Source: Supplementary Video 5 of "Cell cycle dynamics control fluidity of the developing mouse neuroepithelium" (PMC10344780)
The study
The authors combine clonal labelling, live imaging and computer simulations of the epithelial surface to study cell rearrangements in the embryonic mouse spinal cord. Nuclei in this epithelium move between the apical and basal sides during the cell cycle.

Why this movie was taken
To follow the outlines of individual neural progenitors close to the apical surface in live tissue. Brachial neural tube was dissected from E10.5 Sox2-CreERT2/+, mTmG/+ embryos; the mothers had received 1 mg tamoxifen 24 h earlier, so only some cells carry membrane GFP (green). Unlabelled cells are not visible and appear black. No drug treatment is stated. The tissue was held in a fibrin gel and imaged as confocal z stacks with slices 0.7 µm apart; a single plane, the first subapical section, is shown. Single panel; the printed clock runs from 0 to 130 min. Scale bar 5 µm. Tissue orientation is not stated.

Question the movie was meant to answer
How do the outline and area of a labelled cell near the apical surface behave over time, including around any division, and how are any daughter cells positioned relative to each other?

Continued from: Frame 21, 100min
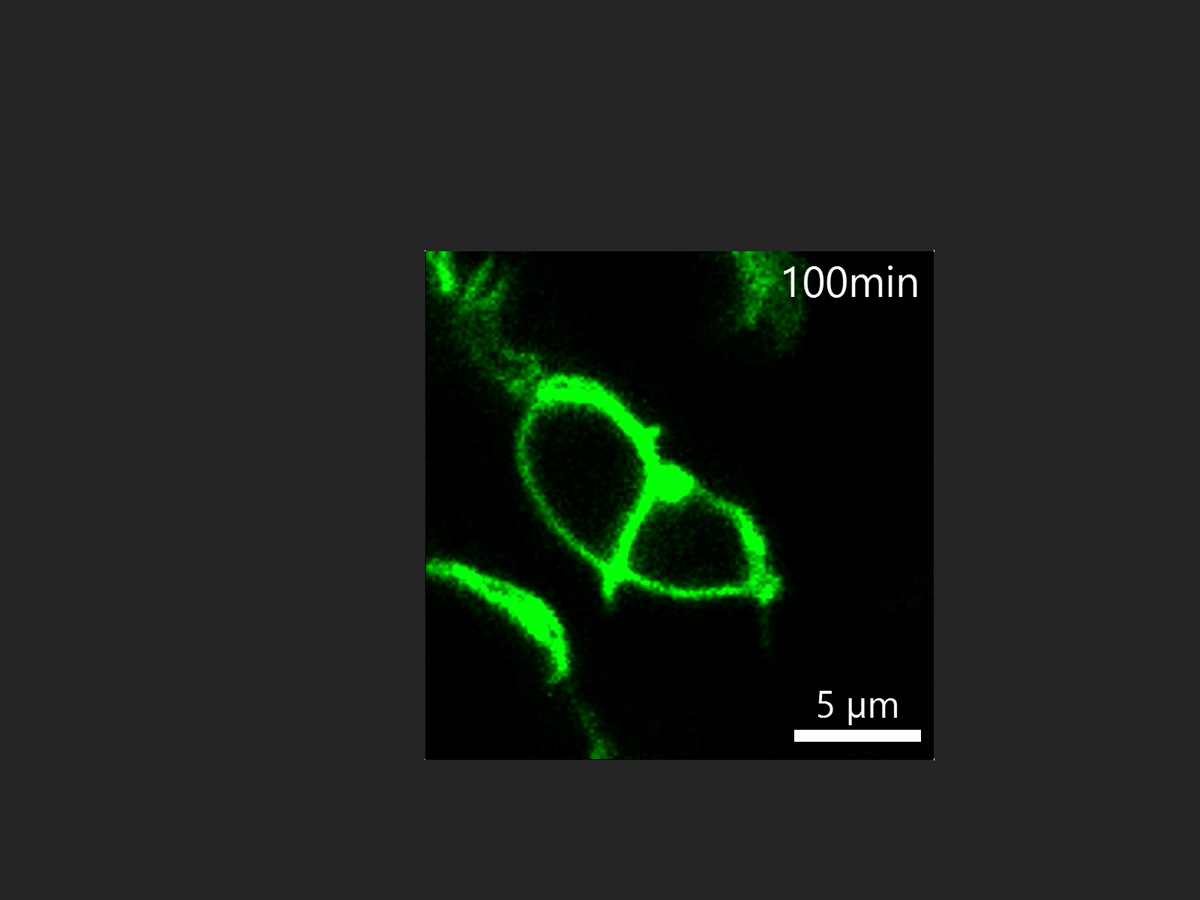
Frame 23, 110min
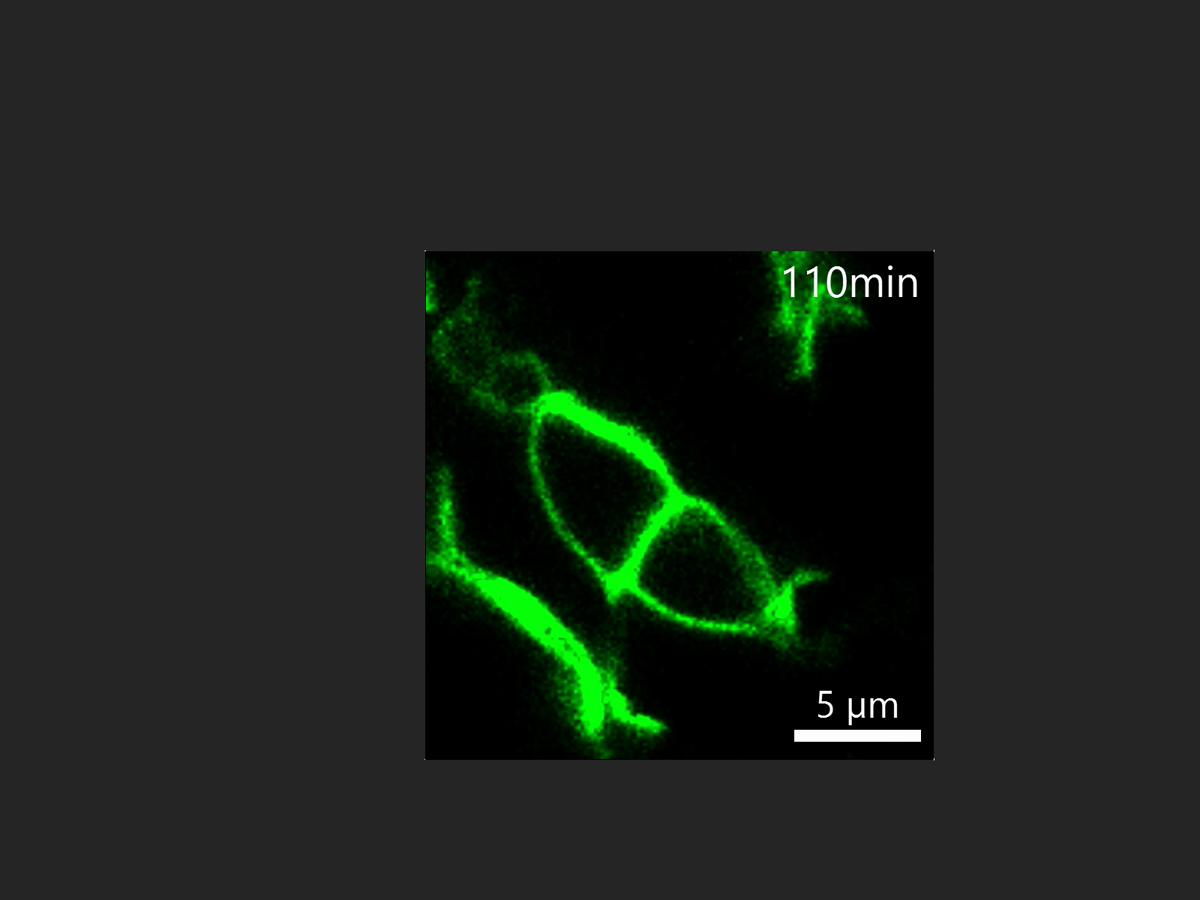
The sisters remain attached and, in this plane, change shape more than size. The daughter nearer the bright membrane patch loses its rounded shoulder and tapers at both ends, yet its section stays near 24 µm². Its sister measures about 19 µm² against 17, but its outer wall is blurred, suggesting a slanting surface, and that alone could account for the difference. The sister's withdrawal has therefore paused or slowed here rather than clearly reversed. The 105 min view repeats 100 min, so these changes could have taken up to 10 min. Pressure from unlabelled neighbours on slim, soft processes, or cytoplasm moving along them, would reshape both without much change in section.

The interface is still a continuous partition of about 4–4.5 µm, so no neighbour has separated the pair at this level 45 min after division, and it swings back a few degrees more. The membrane mass at one end has given way to a clean junction; unfolding, internalisation or movement of midbody-associated membrane out of plane could explain that.

The sister's far corner now carries a hooked process about 1.5–2 µm long, probably probing between unlabelled cells. The labelled neighbour extends alongside the pair and ends in a fork, so its profile remains as plastic as before.

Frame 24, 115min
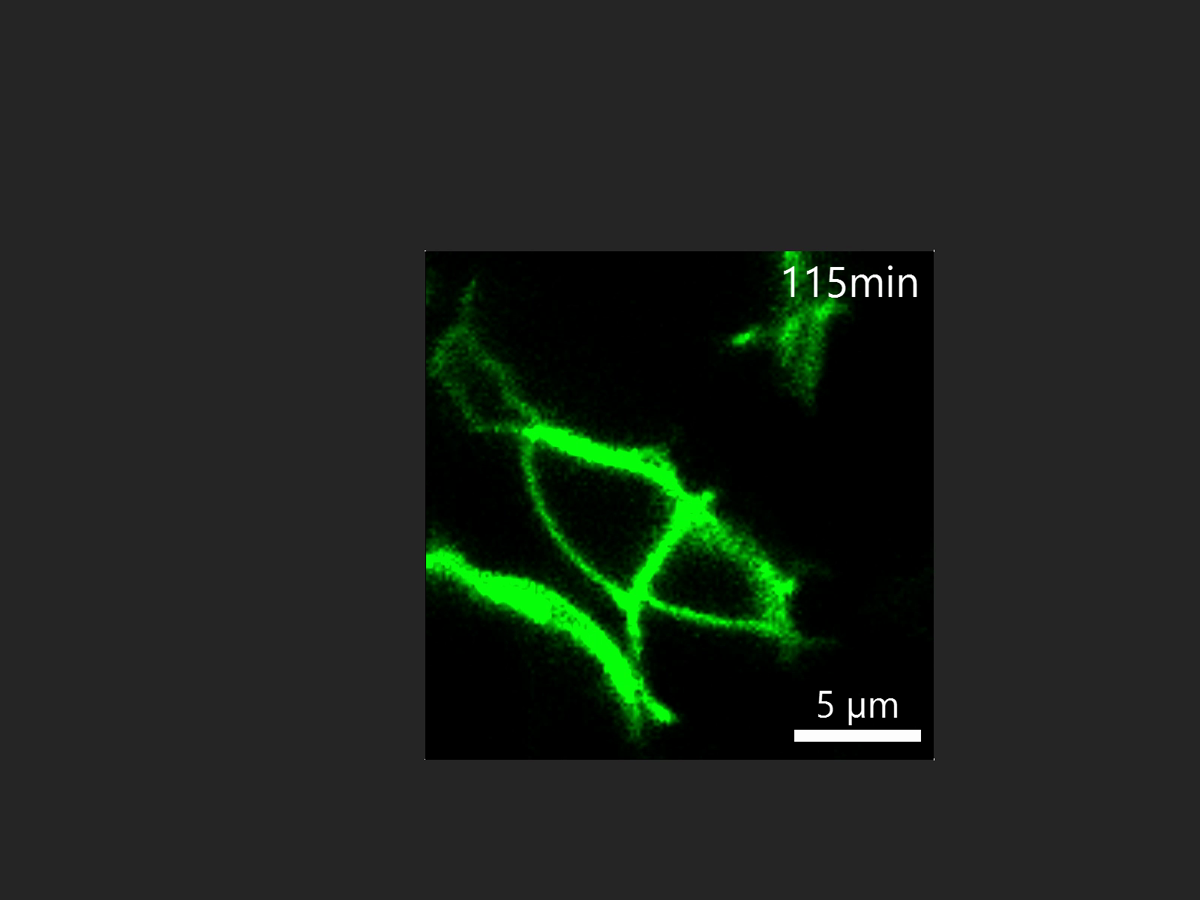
The sisters stay joined 50 min after division, with an interface still about 4–4.5 µm long and no gap, while their free surfaces keep being remodelled. The sister farther from the bright membrane patch loses roughly a fifth of its section and becomes angular, its rounded outer wall now straighter and its hooked corner replaced by a blunt end with two faint tips. The other daughter keeps a similar area but gains a shoulder on its bright side. Unlabelled neighbours pressing on slim, soft processes probably explain this, although the sister's broad, blurred wall could be a sloping surface sectioned obliquely.

At the interface end facing the labelled neighbour, a thin process about 3 µm long now runs up to that cell with no dark gap, so labelled cells separated by unlabelled ones appear to touch again. It could belong to either daughter or the neighbour, and may be newly grown or moved into plane. Similar subapical protrusions, mostly 2–3 µm long, meet between non-adjacent cells in the chick spinal cord [PMC8995095]. At the opposite end membrane thickens again, so the clean junction at 110 min was not lasting resolution; folds passing through this plane fit better than permanent removal.

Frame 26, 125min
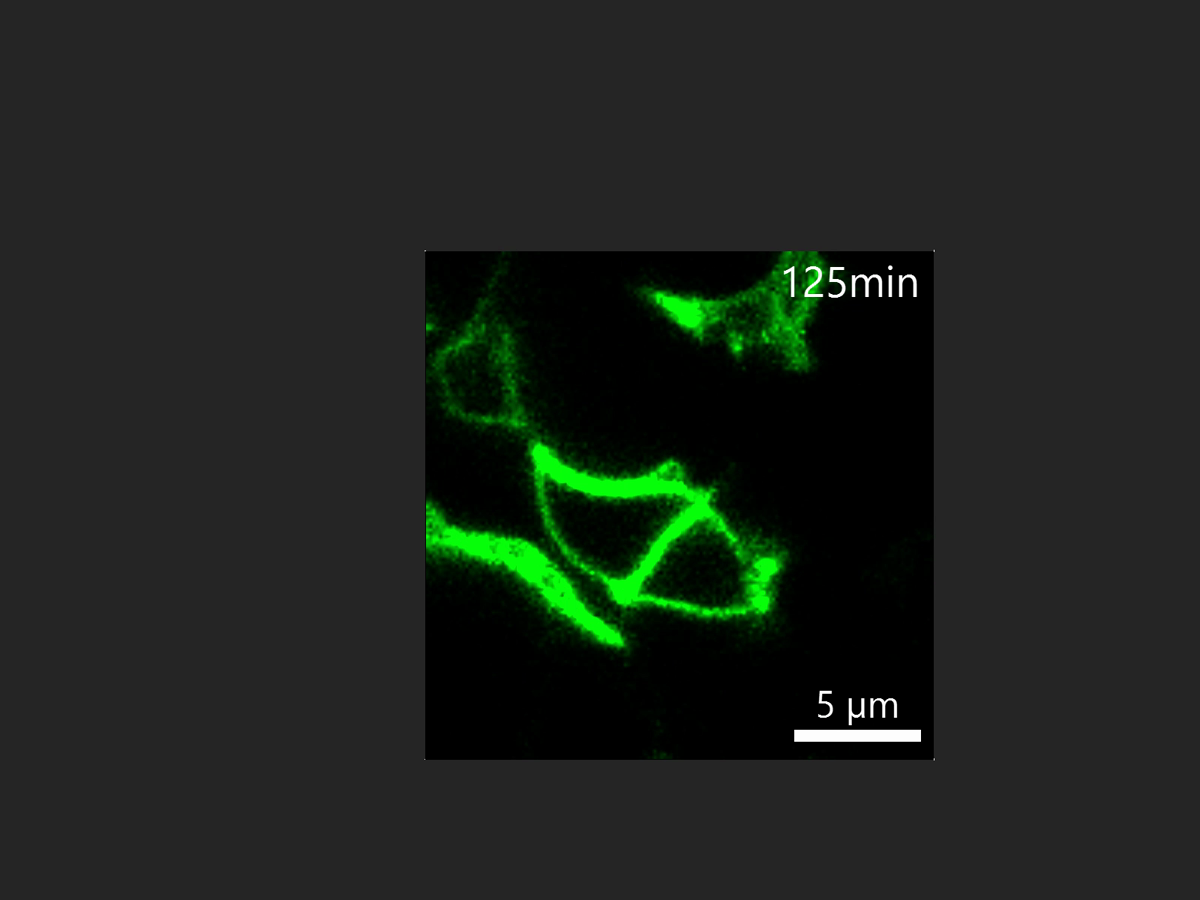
The sisters remain in direct contact an hour after division, and both are settling toward slim, angular interphase-like profiles. Their interface is straight, unbroken and about 4.5–5 µm long, having turned roughly 10° further, so no unlabelled cell has visibly wedged between them in this plane. The 120 min view looks like a repeat of 115 min, so these changes took up to 10 min.

The daughter nearer the bright membrane patch loses area as its thick wall changes from bulging outward to sagging inward, leaving a small membrane loop outside it. A neighbour swelling against a soft process could cause this, though wall tension is possible. In the sister, the broad, blurred wall is now thin and sharp, which supports an earlier oblique section rather than thickened membrane.

The process between the interface and the labelled neighbour is gone, and the neighbour ends in one point instead of a fork. Retraction fits, but more distant labelled profiles also change, so a depth shift may contribute.

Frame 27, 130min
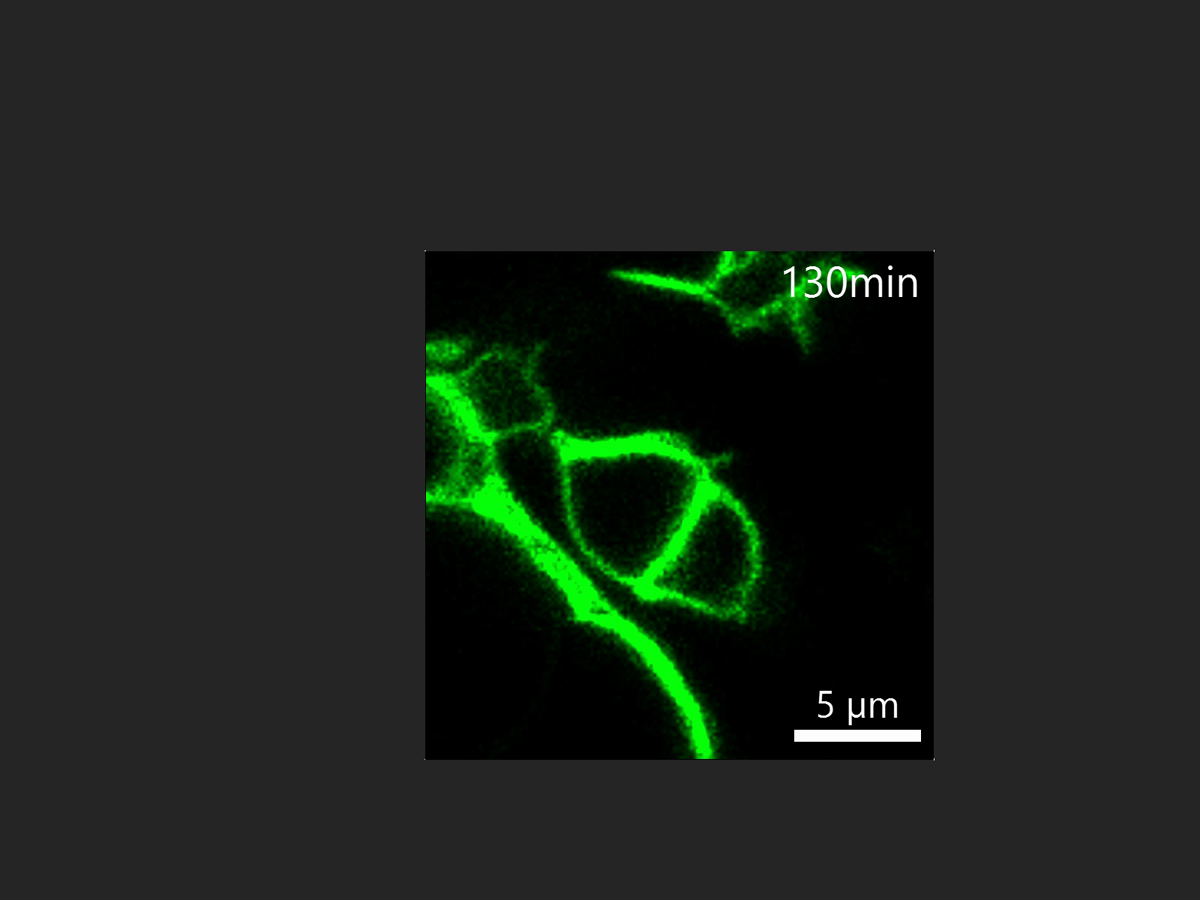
Sixty-five minutes after division the sisters still share one unbroken interface, about 4.5–5 µm long, so no unlabelled cell has visibly separated them in this plane by the end of the movie. It has swung back by roughly 5–10°, against the turn of the previous interval, and lies close to the angle of the original furrow.

Only one sister keeps a slim profile. The daughter nearer the bright membrane patch regains over a quarter of its area, from about 17 to 22 µm², as its inward-sagging wall bows outward. Its sister narrows from about 4.4 to 3.2 µm but is taller along the interface, so its section stays near 13 µm², its smallest since division, while its knobbed end gives way to a smooth, convex wall. A quick rebound in one daughter fits changing pressure from unlabelled neighbours, or cytoplasm shifting along the process, better than lasting wall tension; the sister has probably kept more of its cell body basal. The membrane loop is gone, and a short process lies near that end of the interface.

The labelled neighbour now runs over 5 µm farther past the pair and opens into a broader profile at its other end. Such rapid lengthening, with more distant cells also changing outline, makes a shift in depth or tilt likely, so some of the area change may share that cause.

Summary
This neuroepithelium keeps a continuous apical surface while its progenitors' nuclei shuttle in depth, so each cell's subapical section can swell and slim with its cycle. From 0 to 25 min the central progenitor was a slim, angular process moulded between unlabelled neighbours. It had begun to swell by 30 min, reached a near-round profile about 10 µm across by 45 min and its full size by 50 min, consistent with nuclear arrival and mitotic rounding. It elongated and furrowed by 60 min and was partitioned by 65 min. The daughters lost most of their mitotic size between 70 and 90 min, fastest between 70 and 75 min. They then diverged: one hovered at 17–25 µm², while its sister slimmed overall to about 13 µm², probably through basal movement of cell bodies, pressure from neighbours and some change in depth or tilt. They kept one interface, about 6 µm long at first and mostly 4–5 µm afterwards, to 130 min. It swung about 25° away from the furrow's orientation by 85–90 min and had returned by the end, so the pair rocked rather than rotated. The labelled neighbour repeatedly changed shape around them. Seven of the 27 views nearly repeat the one before, so some changes are timed only to 10 min.

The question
For this one cell, the movie answers clearly at the subapical level. Its section grew from a small triangle (0–25 min), roughly 8 µm², to about 18–24 (30 min), 70 (45 min) and 85–93 µm² (50–55 min), about elevenfold, then divided largely within the plane (60–65 min). Daughter sections began unequal, about 51 and 40 µm², and were 21 and 23 µm² by 90 min. Thereafter the one nearer the membrane patch stayed near 21–25 µm² apart from a brief dip to 17 at 125 min, while its sister declined to about 13 µm² with only a small, uncertain rise at 110 min. The daughters stayed adjacent throughout, with no unlabelled cell visible between them (90, 110 and 130 min). The answer is partial for the apical surface and the tissue: neighbours can differ along the apical–basal axis in another pseudostratified epithelium, mouse lung [PMC8570695], so one plane cannot exclude separation at another depth; depth shifts blur area changes; and 65 min of contact in one pair does not measure rearrangement rates.

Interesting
First, fine subapical processes appear and vanish within 5–10 min (0–25, 90, 110–125 min), and one reaches the labelled neighbour (115 min). In chick spinal cord such protrusions, mostly 2–3 µm long, move at about 40–80 nm/s and meet between non-adjacent cells [PMC8995095], so a 3 µm process could come and go between these frames. I am fairly sure that processes exist, less sure that they extend and retract rather than cross the plane. Faster full-depth imaging, with latrunculin A or the mutant WAVE1 used in that study, would test this.

Second, one daughter keeps a thick, bright wall on one free side (75–130 min), which its sister mostly lacks. It extends from the bright patch present beside the mother. It could be folded membrane, an oblique wall or an abutting sheet from another labelled cell. Confidence in any one is low; three-dimensional reconstruction or multicolour labelling would separate them.

Third, the labelled neighbour thins into an arc bordering a large dark region (90, 130 min), as if stretched around a swelling unlabelled cell, possibly mitotic. This is a guess, although in mouse neocortex rounding progenitors do push neighbouring processes aside [PMC5931692]. In mTmG tissue unrecombined cells should carry membrane Tomato, so imaging it with a DNA dye would show whether a neighbour's rounding deforms both this cell and the sisters.

